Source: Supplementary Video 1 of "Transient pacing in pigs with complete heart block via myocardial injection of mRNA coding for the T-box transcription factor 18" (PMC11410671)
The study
The authors test synthetic, in vitro-transcribed (IVT) messenger RNA as a way to deliver genes to heart muscle, compare it with adenoviral vectors, and ask whether mRNA for the transcription factor TBX18 can be used to make a biological pacemaker.

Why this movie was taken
It is part of the basic comparison of the two delivery methods in culture, using a reporter gene instead of TBX18. Cells are monolayers of ventricular myocytes from 2- to 3-day-old rats; such cultures also contain non-myocytes. Top row, labelled Adv GFP: cells given adenovirus encoding green fluorescent protein (GFP). Bottom row, labelled IVT GFP: cells transfected with synthetic GFP mRNA. Left, greyscale transmitted-light view; right, GFP fluorescence (green), which reports protein made from the delivered gene. The printed clock, read as hours:minutes:seconds after gene delivery, runs from 02:00:00 to 15:00:00 in the usable frames. There is no scale bar in the frames, and the frame interval is not stated.

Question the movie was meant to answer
When does GFP fluorescence appear with each delivery method, and how does it change over the first hours?

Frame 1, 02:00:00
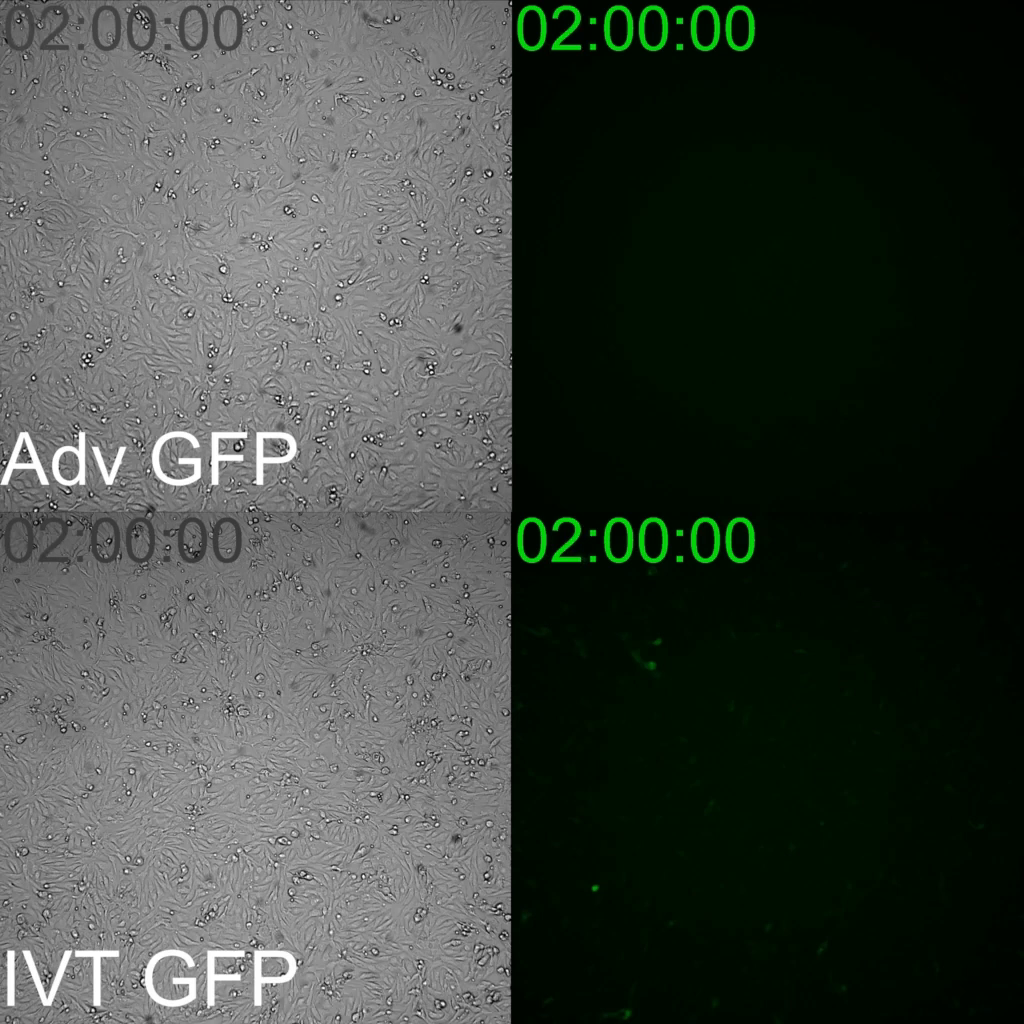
Two sheets of neonatal rat ventricular myocytes, with some non-myocytes among them, are being asked to make the same protein from two kinds of instruction. Adenovirus must enter by endocytosis, escape the endosome, travel to the nucleus and deliver its DNA there; the cell then transcribes it, exports the mRNA and translates it. Synthetic mRNA skips the nuclear steps: once it reaches the cytoplasm, ribosomes can read it directly. In both cases GFP must fold and form its chromophore before it glows, so fluorescence onset lags translation. The movie tests how much time the shorter route saves and how expression then develops.

At two hours, both cultures are nearly continuous sheets of spread, elongated cells, dotted with rounded, refractile ones that are probably dying or poorly attached. The mRNA-treated sheet already contains a few dim fluorescent cells, some with elongated outlines, so translation has probably begun in a minority. The compact bright spots are less certain, since dead cells can autofluoresce, but the virus-treated sheet has similar rounded cells and no comparable signal. Its only glow is a diffuse central haze, also present in the mRNA culture and best read as background, so no adenoviral GFP is detectable yet.

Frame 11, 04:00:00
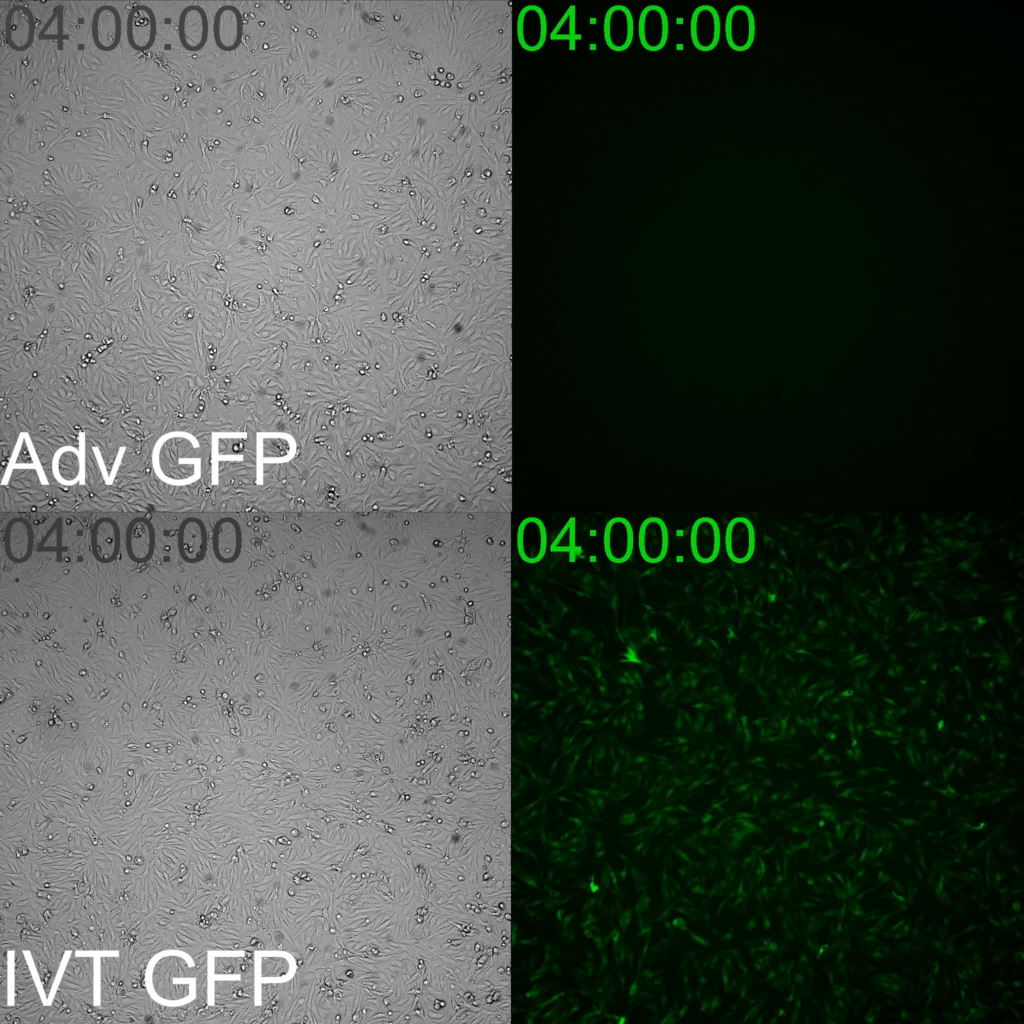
Across the mRNA-treated sheet, ribosomes are now translating the delivered message in nearly all the cells that can be followed, and GFP is accumulating. Only a small minority was positive at two hours; dim GFP appears in more than half of the cells by three hours, and by four hours brighter spindle-shaped cells fill most of the field. Such a broad, nearly synchronous onset suggests that most cells took up mRNA in the same early window; in lipoplex-treated A549 cells, GFP onset likewise centred near three hours (PMC4169511). GFP is generally long-lived, so continued translation and chromophore maturation would both raise the signal. The uneven brightness probably reflects how much mRNA escaped endosomes in each cell, though cell type and thickness could also contribute.

The cells near the brightest early patch are still among the brightest, supporting the earlier reading that translation had begun by two hours. The virus-treated sheet shows none at three hours and, at four, at most a trace in a single cell at the edge of detection; elsewhere its genomes may be in transit or being transcribed, but this reporter cannot reveal those steps. Neither sheet visibly retracts or detaches, so early translation comes without obvious damage.

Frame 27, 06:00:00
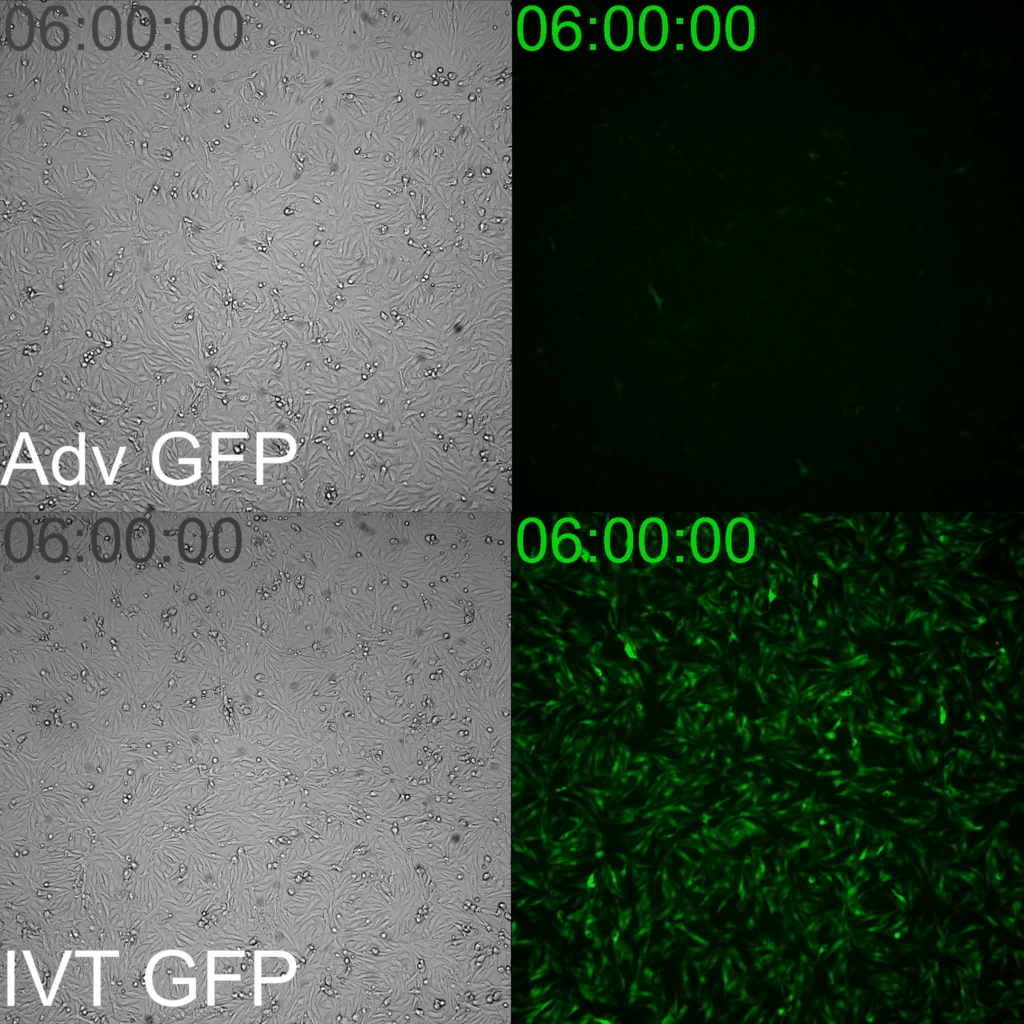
The first virus-treated cells have now completed the nuclear route: genomes delivered, GFP transcribed, and enough protein translated and matured to glow. One slender cell leads at five hours with a handful of fainter ones; by six it is clearly brighter and several dozen dim cells have joined it across the sheet. Growing signal in the same elongated cells argues for real expression rather than debris or autofluorescence. These early cells probably received more viral genomes or got them to the nucleus sooner; the dark majority may be uninfected or still below detection. About as many virus-treated cells are detectable at six hours as mRNA-treated cells were at two, so the longer route costs roughly four hours at this early stage, given these doses.

In the mRNA-treated sheet, GFP keeps accumulating through both hours, mostly as brightening of cells that were already positive, so GFP production and maturation still outpace loss. The second hour adds clearly less than the first, an early sign that net production is slowing. The brightest patch changes from a branched to a narrower outline, suggesting cells there moved or reshaped. Both sheets remain spread and attached.

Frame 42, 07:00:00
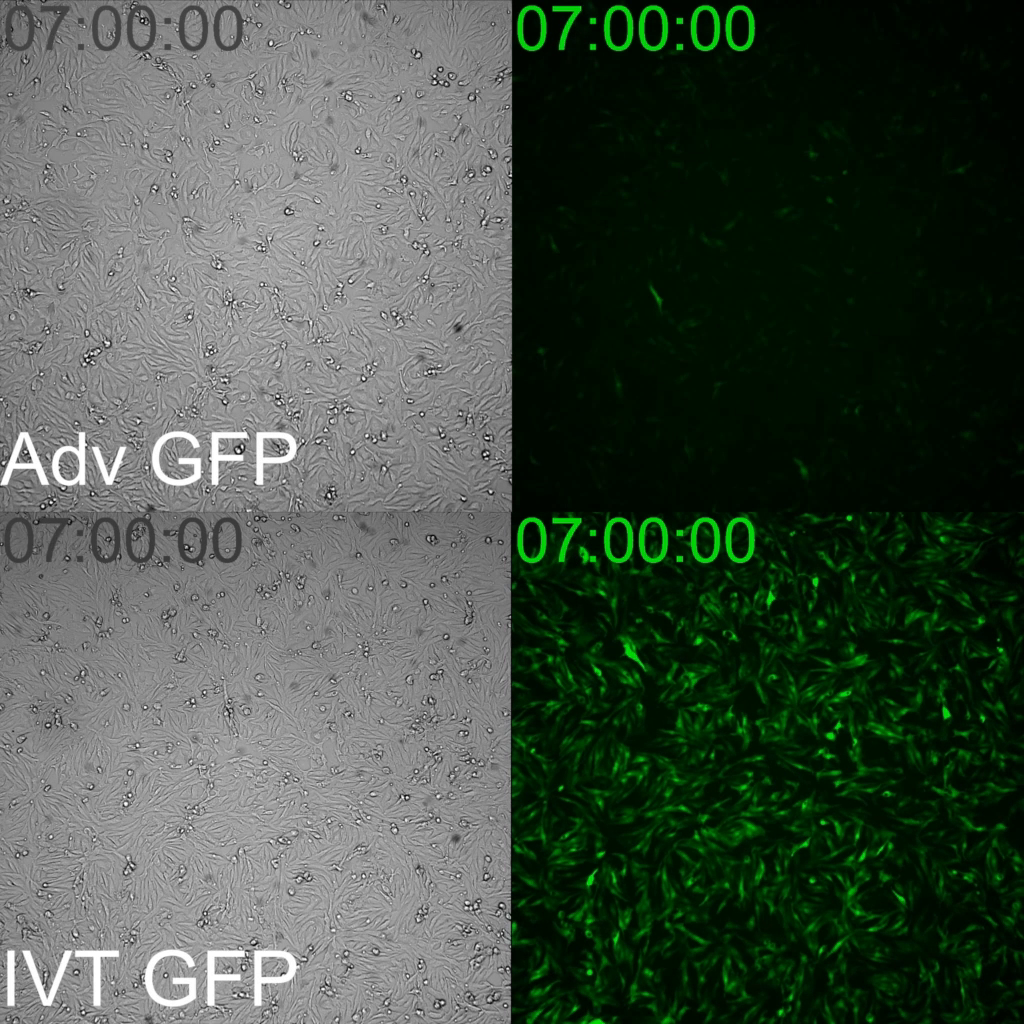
Many more virus-treated cells are crossing the detection threshold as their delivered genomes begin to yield enough GFP. The detectable cells more than triple within this hour, to well over a hundred scattered through the sheet, although nearly all are very faint and the early slender cell, brighter again, still dominates. This staggered recruitment fits cell-to-cell differences in viral uptake, nuclear arrival and the start of transcription, each of which would shift onset in time.

In the mRNA-treated sheet, almost the same set of cells stays positive, with only a modest further gain in GFP of about a tenth. The steep early rise is easing: each hourly gain is now little more than half the one before. Almost no cells remain to be recruited, so net production per cell must be falling, perhaps because some mRNA is already decaying. The brightest cell changes from a compact body to a tapered one with a longer process, supporting the earlier reading that it is reshaping; it may be a motile non-myocyte. Both monolayers remain intact.

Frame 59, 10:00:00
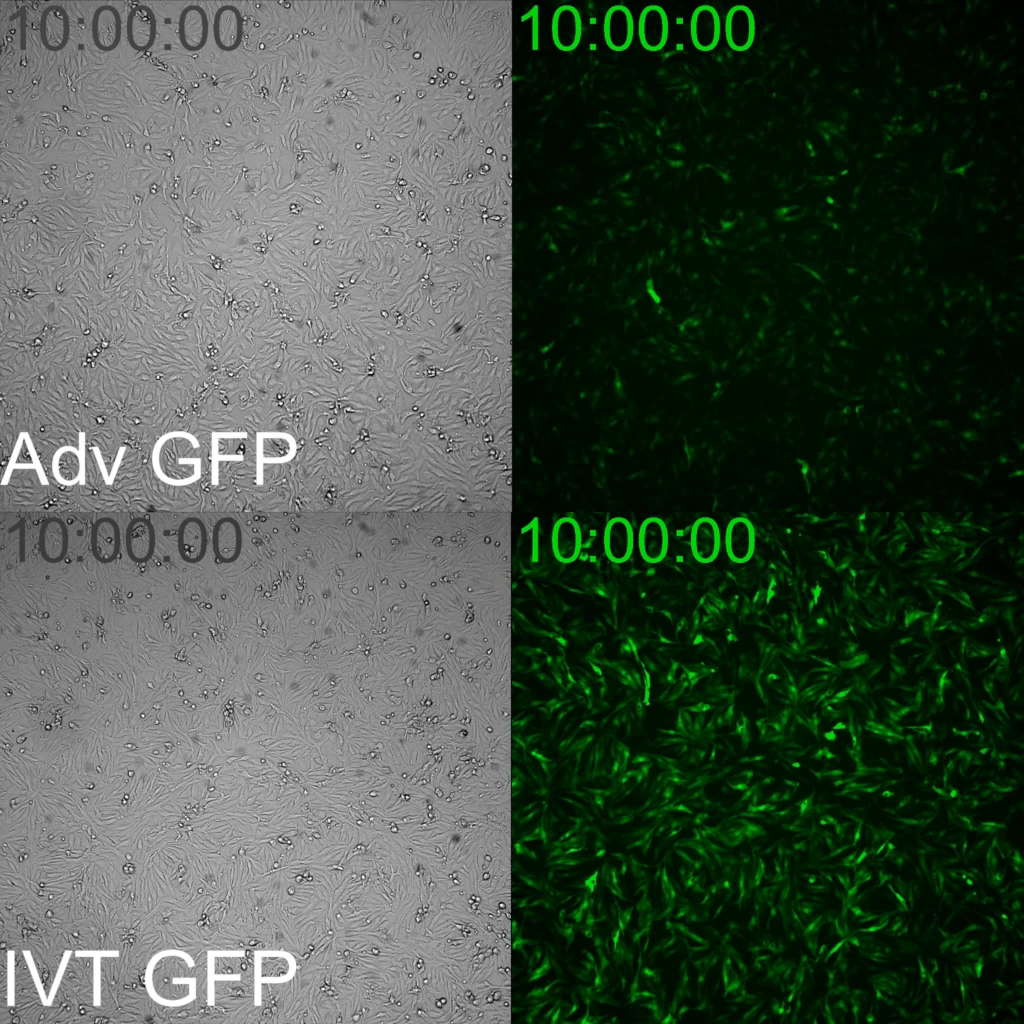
Adenoviral expression is now being revealed through most of the sheet as more cells accumulate detectable GFP made from their own new transcripts. About half of the cells that can be followed are detectable by eight hours and more than four-fifths by ten, while those that lit up first keep brightening. This weakens the idea that the dark majority was uninfected: many cells were evidently still below detection. Because viral DNA can be transcribed repeatedly, transcripts and GFP probably build up together, though even now most cells remain far dimmer than mRNA-treated ones. Half of the mRNA-treated cells were detectable by about three hours, so the population lag is nearer five hours.

The mRNA-treated sheet reaches its plateau, its hourly gain shrinking to almost nothing between eight and ten hours with largely the same GFP pattern. Synthesis may now roughly balance loss, or mRNA may be waning while stable GFP persists; fluorescence alone cannot separate these. Its brightest cell extends hour by hour into a long, thin form as one end advances and the other stays in place, consistent with a motile non-myocyte. Elsewhere one slender cell loses its processes and condenses into a compact bright body, possibly dying. Neither monolayer shows widespread detachment.

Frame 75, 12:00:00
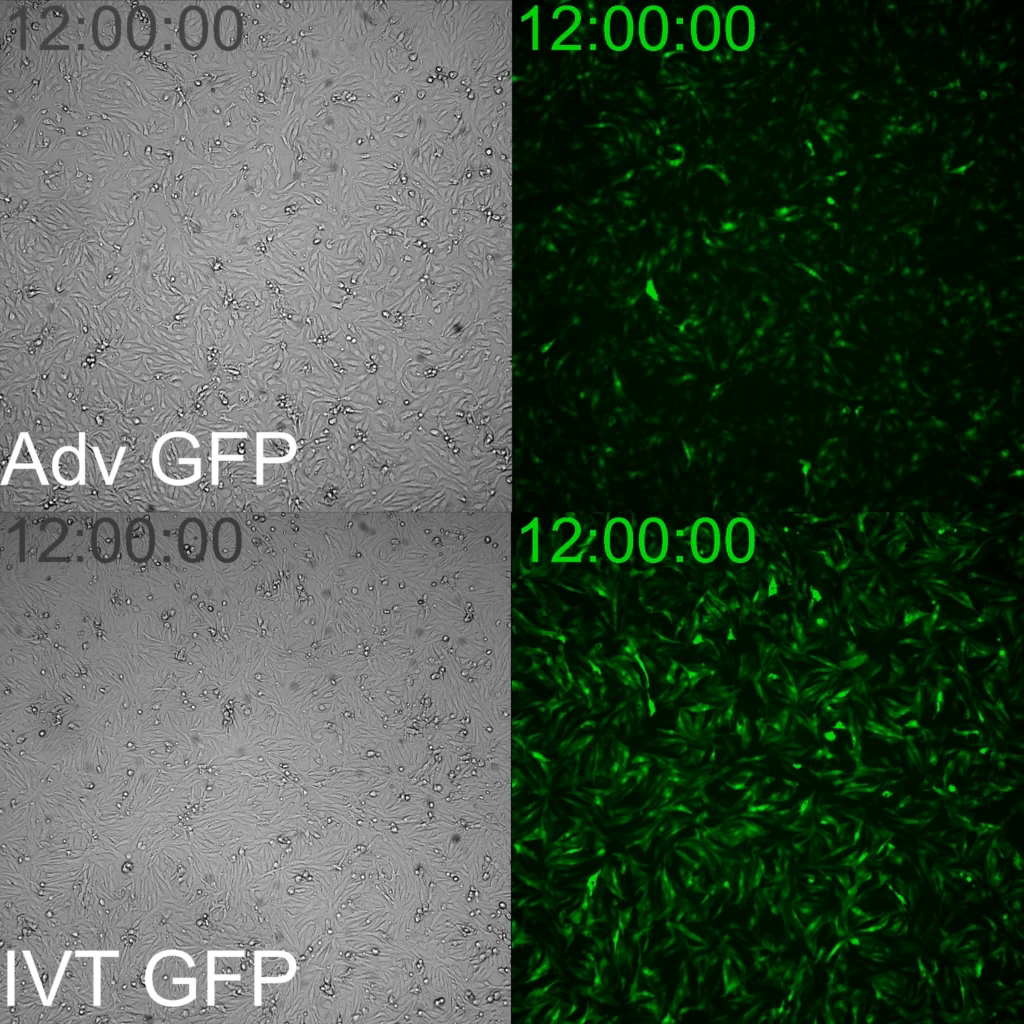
Virus-treated cells are still raising their GFP content, now more by brightening than by recruitment. Cells visible at ten hours gain signal in place at eleven and again at twelve, the typical cell roughly doubling, while additional faint cells emerge between them. This steady gain fits continuing transcription from viral genomes held in the nucleus, with each new mRNA translated many times. Output stays very uneven: a few cells far outshine their neighbours, probably because they carry more active genomes. The brightest one broadens from a slender rod into a wedge, so reshaping is not peculiar to mRNA-treated cells.

The mRNA-treated sheet holds its plateau, still much brighter overall. If GFP is lost slowly, translation at the early rate should have kept raising the signal; the flat level therefore suggests synthesis has fallen well below its early peak, through mRNA decay or reduced translation of surviving mRNA. In A549 cells, modelled half-lives near 11 hours for mRNA and 12 for GFP (PMC4169511) would not level off this soon, so message use or GFP turnover is probably faster here. Its longest bright cell keeps advancing at one end to eleven hours, then swells there while a long process still trails behind, consistent with migration, although two cells in file are possible. Both sheets remain attached.

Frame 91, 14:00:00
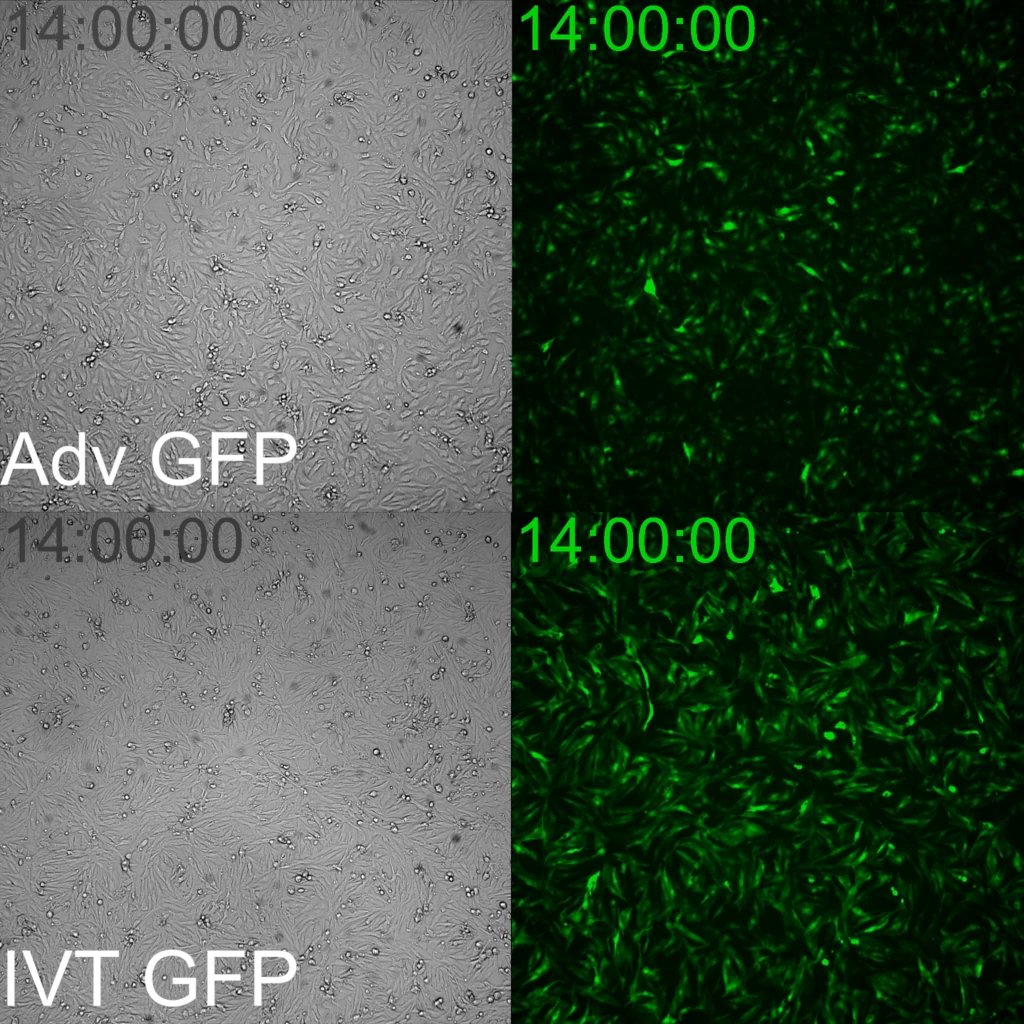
The virus-treated cells are still adding GFP, and the gain now comes from the whole population rather than a few leaders. From twelve to fourteen hours, dim cells brighten proportionally more than the leaders and fill in between them, with no sign of a plateau. This fits nuclear viral genomes that keep supplying fresh transcripts, though slow GFP loss also helps the signal climb. Some regions stay dark, probably because cells there received fewer genomes or express them later.

The mRNA-treated sheet remains brighter but gains nothing obvious, so the gap is narrowing from the adenoviral side. A pool of mRNA that is not renewed would behave this way, with stable GFP masking its decline. A few of its strongly expressing cells now break up: one bright spindle is replaced within an hour by a row of round GFP-filled bodies, and a nearby spindle gives way in the next hour to a rounded body with small fragments. The same bodies are refractile in transmitted light, so these cells are probably dying, perhaps by apoptosis, but too few do so to account for the plateau. The long bright cell pushes its leading end further forward while its rear stays in place, as a crawling cell would. Both sheets otherwise remain attached.

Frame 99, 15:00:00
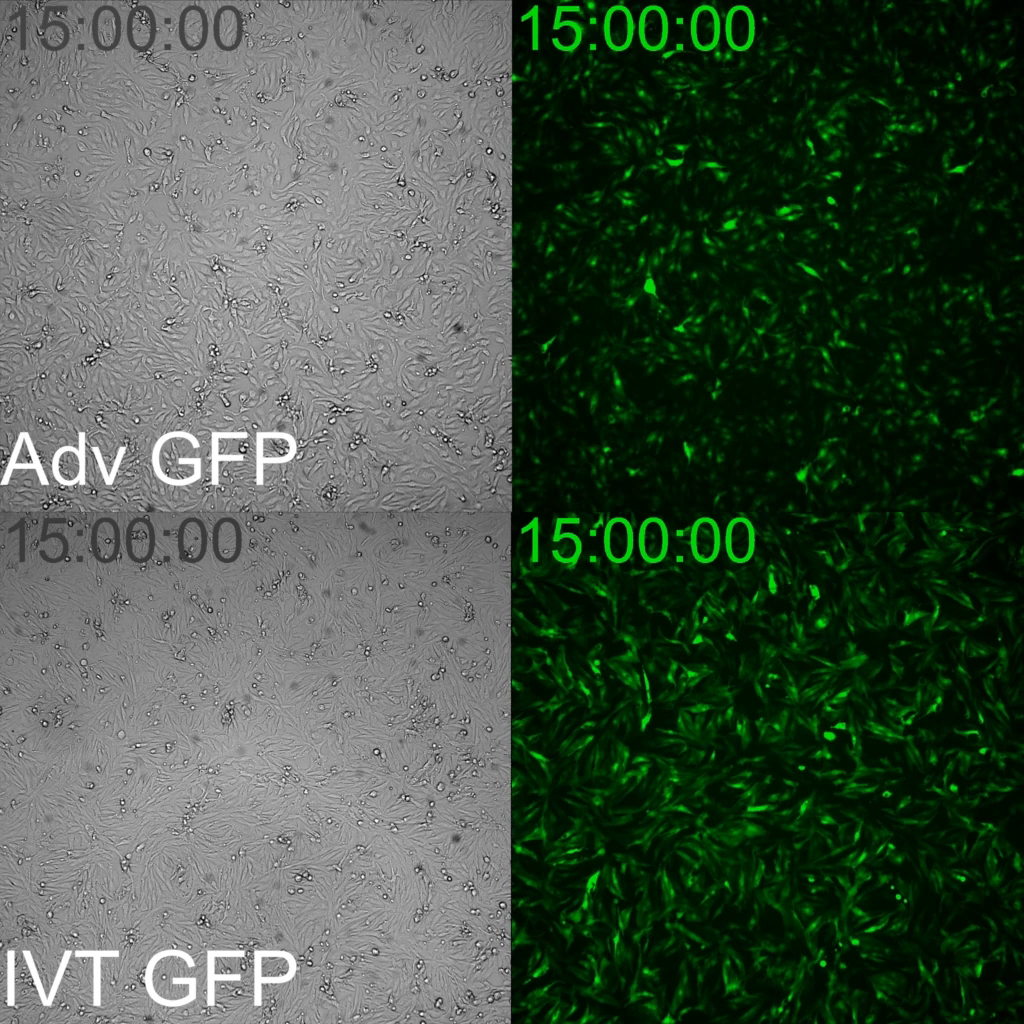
The virus-treated cells are still accumulating GFP, with the overall signal up by roughly a tenth in this last hour: the same cells stay lit, dim ones edge brighter, and the darker regions fill in only slightly. Nuclear genomes are probably still feeding translation, although one modest step cannot show whether the rise is slowing. The mRNA-treated sheet keeps its plateau and remains brighter overall, consistent with stable GFP outlasting a fading message.

Motility continues under both treatments. The long bright mRNA-treated cell withdraws its rear while its advanced end holds its ground; after the earlier forward extension, this completes a net displacement, as in crawling by front extension and rear retraction. A bright virus-treated cell near the lower edge draws from an elongated form into a compact wedge. The rounded fragments of the broken mRNA-treated cells remain, and another round GFP-filled body appears beside a bright cell, so scattered rounding or death continues.

Across the movie, mRNA gives an early, broad rise and then a plateau, whereas adenoviral expression trails by about four to five hours at comparable numbers of positive cells and climbs gradually. Neither sheet detaches, but largely intact monolayers do not establish normal myocyte function.

